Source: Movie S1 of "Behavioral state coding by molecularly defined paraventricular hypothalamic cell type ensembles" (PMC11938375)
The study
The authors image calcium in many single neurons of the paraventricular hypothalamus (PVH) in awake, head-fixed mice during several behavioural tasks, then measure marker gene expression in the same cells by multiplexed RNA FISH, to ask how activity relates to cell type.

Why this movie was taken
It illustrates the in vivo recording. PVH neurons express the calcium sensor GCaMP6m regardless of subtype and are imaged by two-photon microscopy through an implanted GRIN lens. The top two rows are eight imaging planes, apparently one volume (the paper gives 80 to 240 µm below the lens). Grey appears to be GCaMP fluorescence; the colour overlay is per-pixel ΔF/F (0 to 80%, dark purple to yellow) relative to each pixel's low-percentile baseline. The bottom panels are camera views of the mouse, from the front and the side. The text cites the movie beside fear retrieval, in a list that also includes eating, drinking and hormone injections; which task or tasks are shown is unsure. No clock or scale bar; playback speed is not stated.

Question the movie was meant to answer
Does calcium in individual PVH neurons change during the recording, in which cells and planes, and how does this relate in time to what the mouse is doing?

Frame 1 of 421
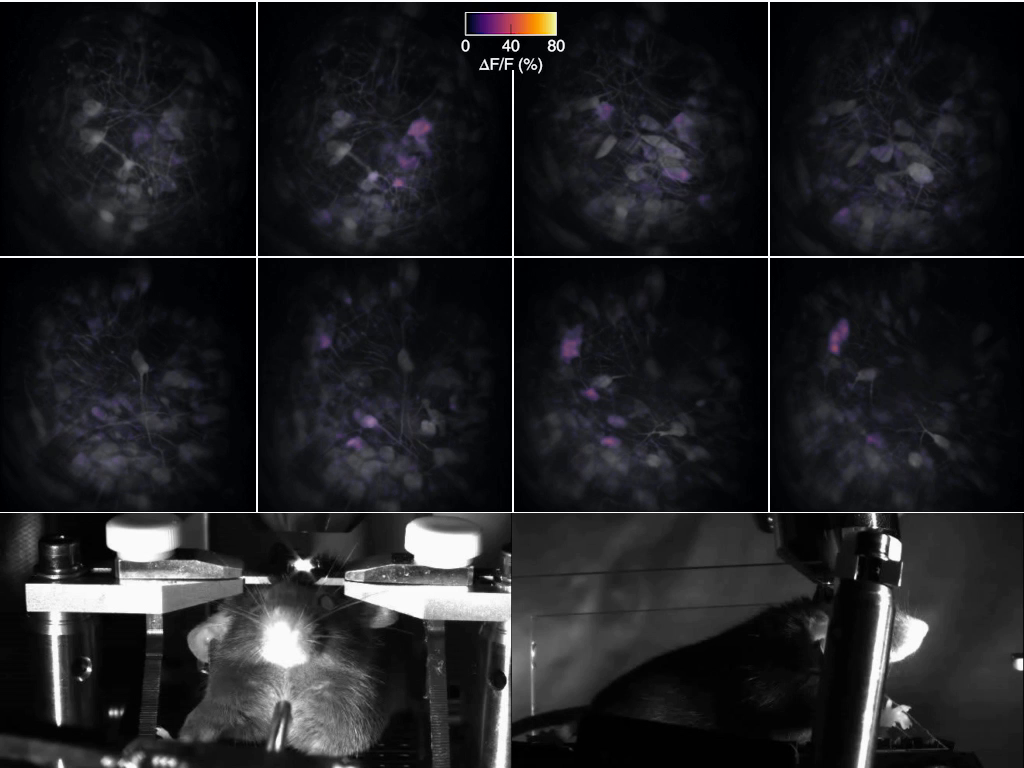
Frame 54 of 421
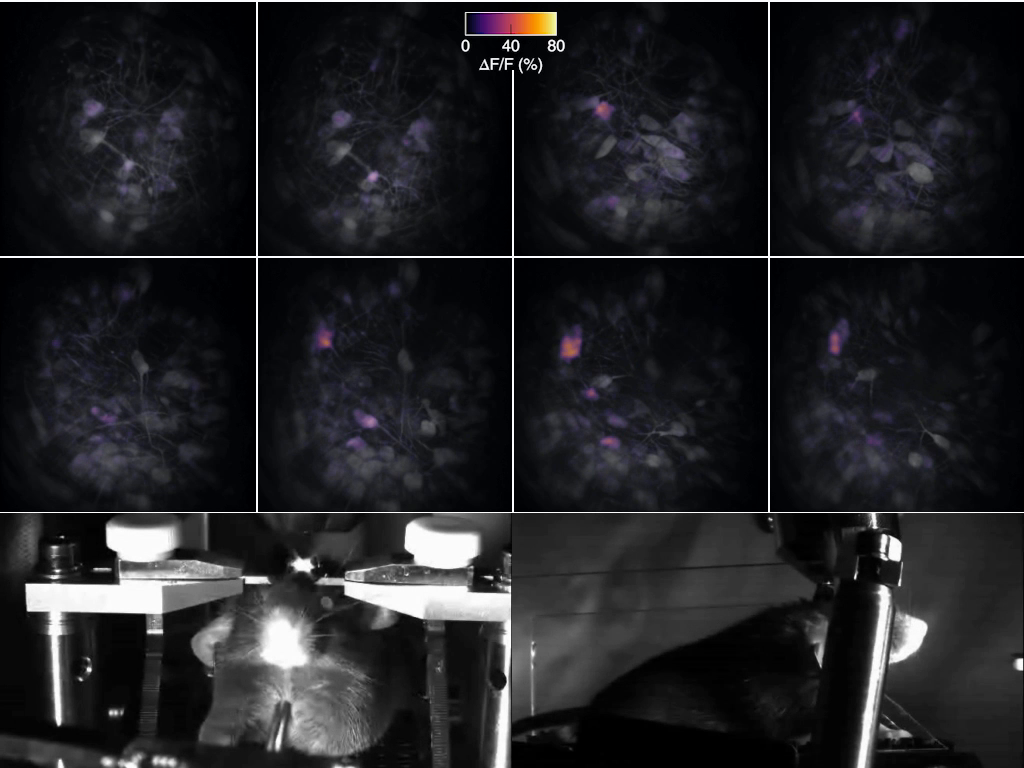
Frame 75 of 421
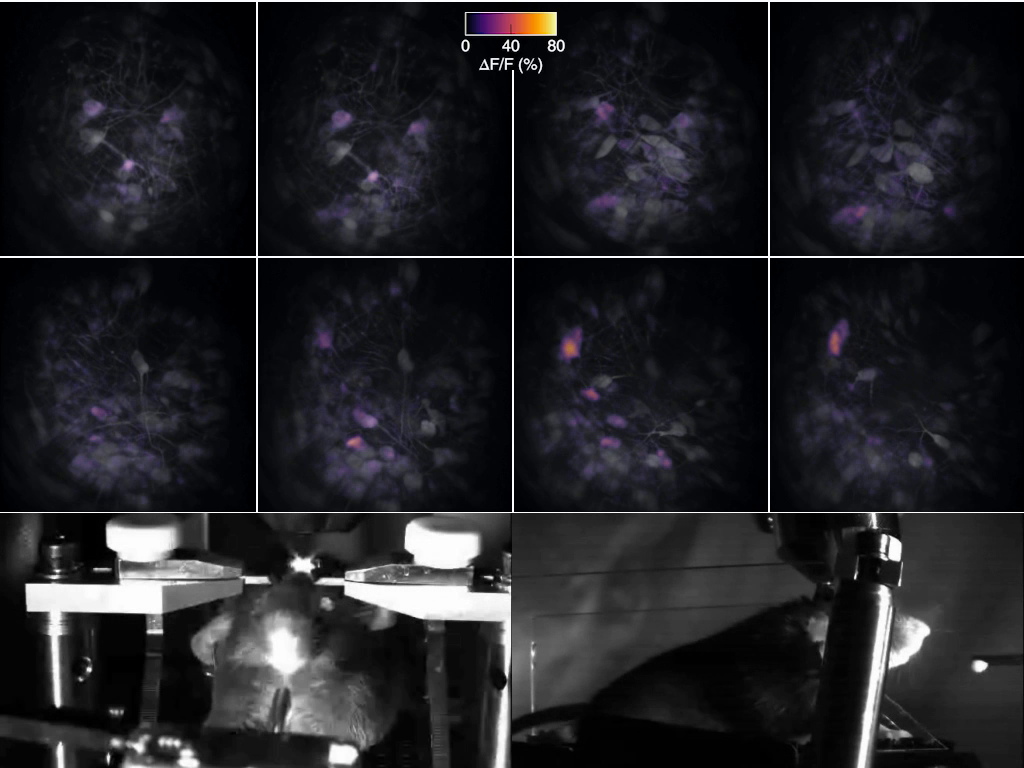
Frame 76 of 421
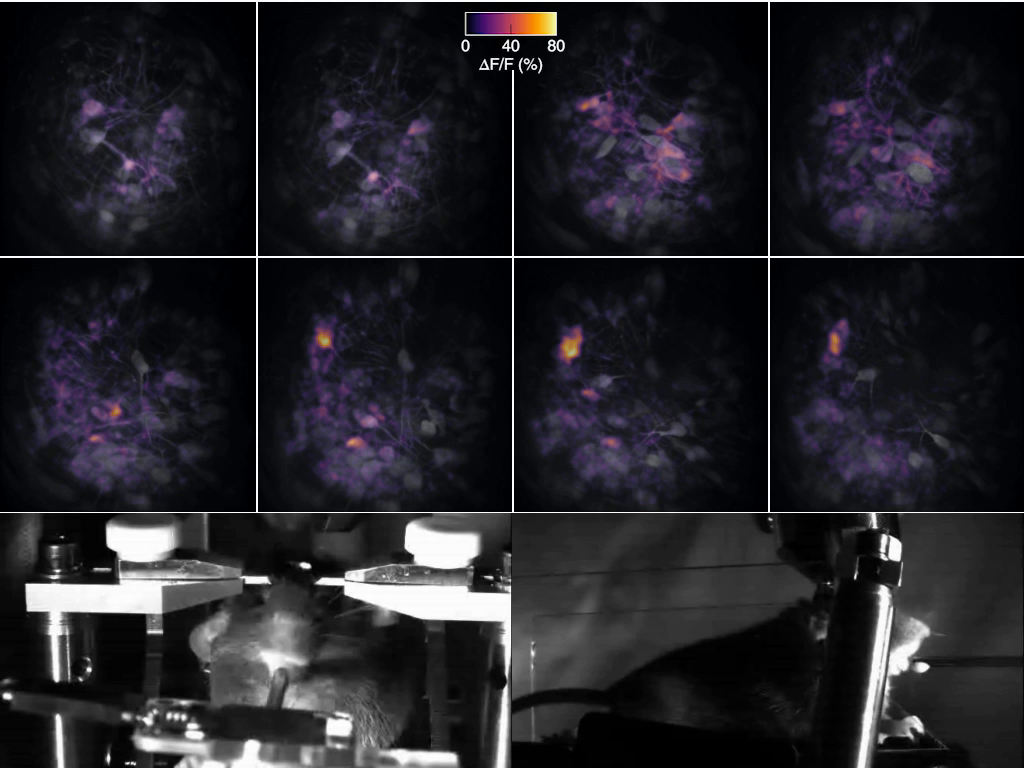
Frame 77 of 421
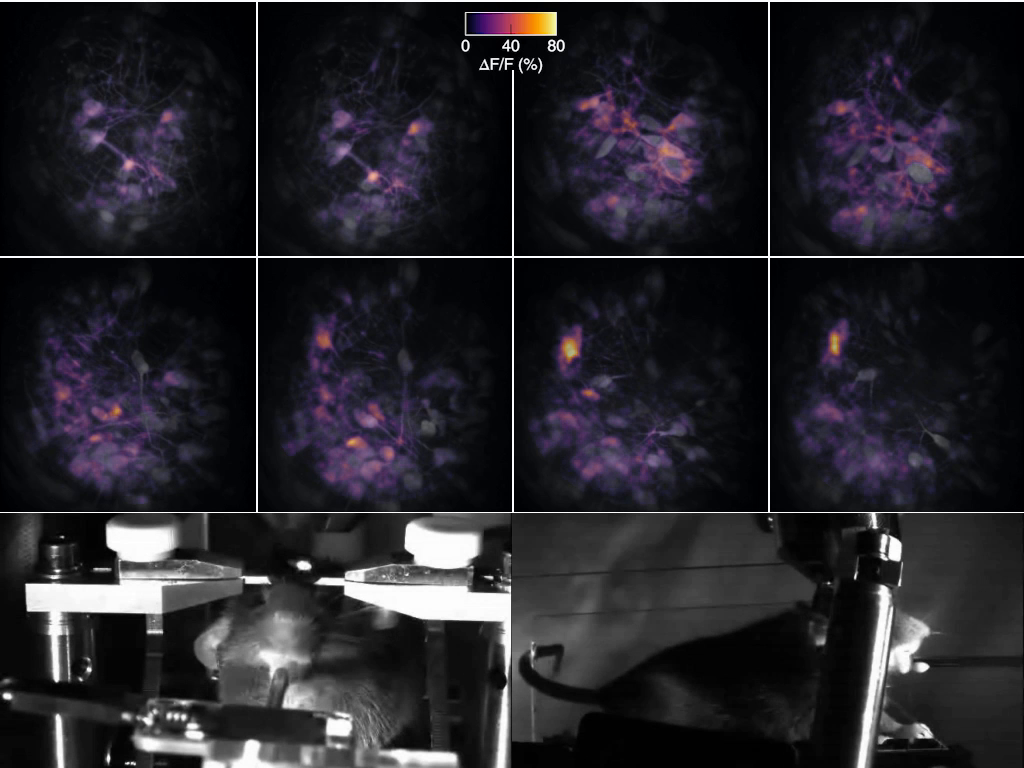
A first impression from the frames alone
An inverse PVH neuron: active when the spout is away, near its floor while the spout is present, and slowly active again after withdrawal. Seen: this soma carries modest ΔF/F from frame 1 to about 81. It is near zero by about 85 and stays grey through licking, the marker period and the post-marker plateau (for example 95, 147, 157, 229, 265). Signal returns weakly by about 289-301 and builds to the end (349-421). Its close neighbour does the opposite and is bright at 76-109. The earlier notes recorded the early signal and the late rise separately and treated the late rise as spontaneous. Taken together, they look like one cell suppressed throughout the spout visit. Inference: a neuron tonically active at rest and inhibited by arousal, threat or fluid availability, or inhibited by its recruited neighbours. Because the baseline is a low percentile, a suppressed cell's floor is drawn as zero, so inhibition is easily mistaken for unresponsiveness. The main alternative is a lasting axial shift when the mouse changes posture at spout arrival.

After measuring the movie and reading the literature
One resting-active neuron goes quiet, then recovers
In one trial, one hypothalamic neuron that was active at rest stayed active when food arrived, went quiet over late eating and the fear tone, and slowly came back after the food spout left. A single trial cannot show that the task caused this, and the paper already plots many inhibited cells.

The claim that this neuron is an inverse of the spout visit cannot be upheld from this movie. It needs repeat visits, raw fluorescence, a focus test and the cell's gene identity, none of which is available. The one statistical test that could be run, comparing the cell's trace with shifted and phase-randomised copies of itself, came out against locking to the spout visit (p about 0.25-0.28) and was not significant even for the most favourable window (p 0.09-0.14).

What is seen is narrower. The movie adds dF/F colour to a fixed average image. After inverting the colours, one central cell in planes six and seven is active at rest (18% in plane six), still active at frames 76-110 (21%), falls through late eating, reaches its floor around frames 161-164 a few seconds into the tone, stays there until the spout leaves at 274, leaves the floor at 280-282 and climbs to the end. Unmixing from background and neighbour gives the same course. The first reader's 'near zero by 85' is an impression of contrast: the tissue around it lights up.

How special is it? Of 15 groups of regions active at rest, 14 are lower late in the spout visit and 7 contain regions that reach the floor, partly what a percentile baseline favours; only this one comes back above half its rest level. Another cell that dips and rises begins to recover before the spout leaves, so slow spontaneous change is a serious rival (0.42 against 0.45 for state-related suppression).

Inhibition by the neighbour is not supported: both are active together, decline together, and the cell stays silent after the neighbour returns to baseline. Body motion does not track it within epochs. A focus shift is unlikely but untestable directly: at its lowest no adjacent plane gains, and its position before and after agrees within a pixel. Cause and mechanism are untested.

The paper already covers the kind of response. It defines inhibition as negative t-auROC, plots 319 cells over repeated trials, and shows inhibited clusters for hedonic eating, fear, post-tone and spout-out epochs, inhibited labelled-line sets and CRH-1 cells that fall during eating and rise afterwards. The worry that a percentile baseline hides inhibition applies to the movie, not to that analysis. Other opened papers report PVH populations reduced by food. What is left is the single-trial trace of one unidentified cell, which I score low.

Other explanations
1. Slow spontaneous fluctuation coinciding with the trial: about 0.42. For: one trial, non-significant surrogates, ramping inside frames 1-75, and a second fall-and-rise cell (plane 8, y204 x158) that starts rising by about 253-265, before withdrawal. Against: recovery starts close to withdrawal.
2. Sustained axial or lateral displacement: about 0.09. For: grey is static, so focus cannot be tested frame by frame; plane-4 signal at this position is raised at 76-147 (16.9, 14.7), although this is where the whole field and the neighbour light up. Against: at 196-273, when the cell is lowest, planes 4-8 are all at or near rest level or lower; position before and after agrees within 1 px; no step at the large spout-arrival movement. In plane 6 the centroid at 76-110 moves to 155.0, 115.7, which is the neighbour's signal; in plane 7 it moves 1.5 px.
3. Display baseline or neuropil: about 0.04 for the main fall. The percentile baseline and -50 offset hide the depth of the floor and favour seeing rest-active cells as falling, but do not create a real drop of this size. The reader's frame-85 onset is a contrast effect.
4. Inhibition by the recruited neighbour: not supported. Both are active at 76-110 and decline together, and the cell is still at floor at 196-273 when the neighbour is back to baseline (5.3 against 5.2). Other local inhibition is untested.
5. Body movement: r = -0.03 and -0.04 within epochs; movement is higher at 76-147 than at other times.

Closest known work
Nearest: PMC11938375 (source, opened). Same experiment, inhibited neurons in the same states pooled over trials. Left as new: only the single-trial time course of one unidentified cell.
PMC10739955 (opened): PVN CRH neurons fall with appetitive stimuli and rise with threat, with diverse single cells. Differs: identified CRH cells; here the type is unknown and the cell is low through the fear cue.
PMC12830986 (opened): PVH Vglut2 photometry rises in foraging and falls rapidly in feeding. Differs: bulk signal, fast fall, no fear cue.
PMC9278954 (abstract only): CRH neurons switch activity states through recurrent inhibition; electrophysiology under stress.
Li 2019 and Kim 2019, cited by the source for food-related inhibition of CRH neurons: not opened.

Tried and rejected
Suppression at spout arrival: rejected. Inhibition by the neighbour: not supported. Motion coupling within epochs: none. The soma below (plane 6, y185 x95) as the reported cell: it is strongly recruited at 76-100 and barely returns. Trial locking by surrogates: not shown. Field search: 10 of 363 ROIs correlate negatively with the population, 5 below -0.2; at a looser threshold 7 ROIs fall and return, from this cell's region and the soma below; at the stricter threshold 5 ROIs in 1 group; 230 of 363 are more than 3 higher at 196-273 than at rest and 24 more than 3 lower. Direct z-shift test: impossible with a static grey layer. A check failed on a missing module; a check ran out of memory after its basic checks.

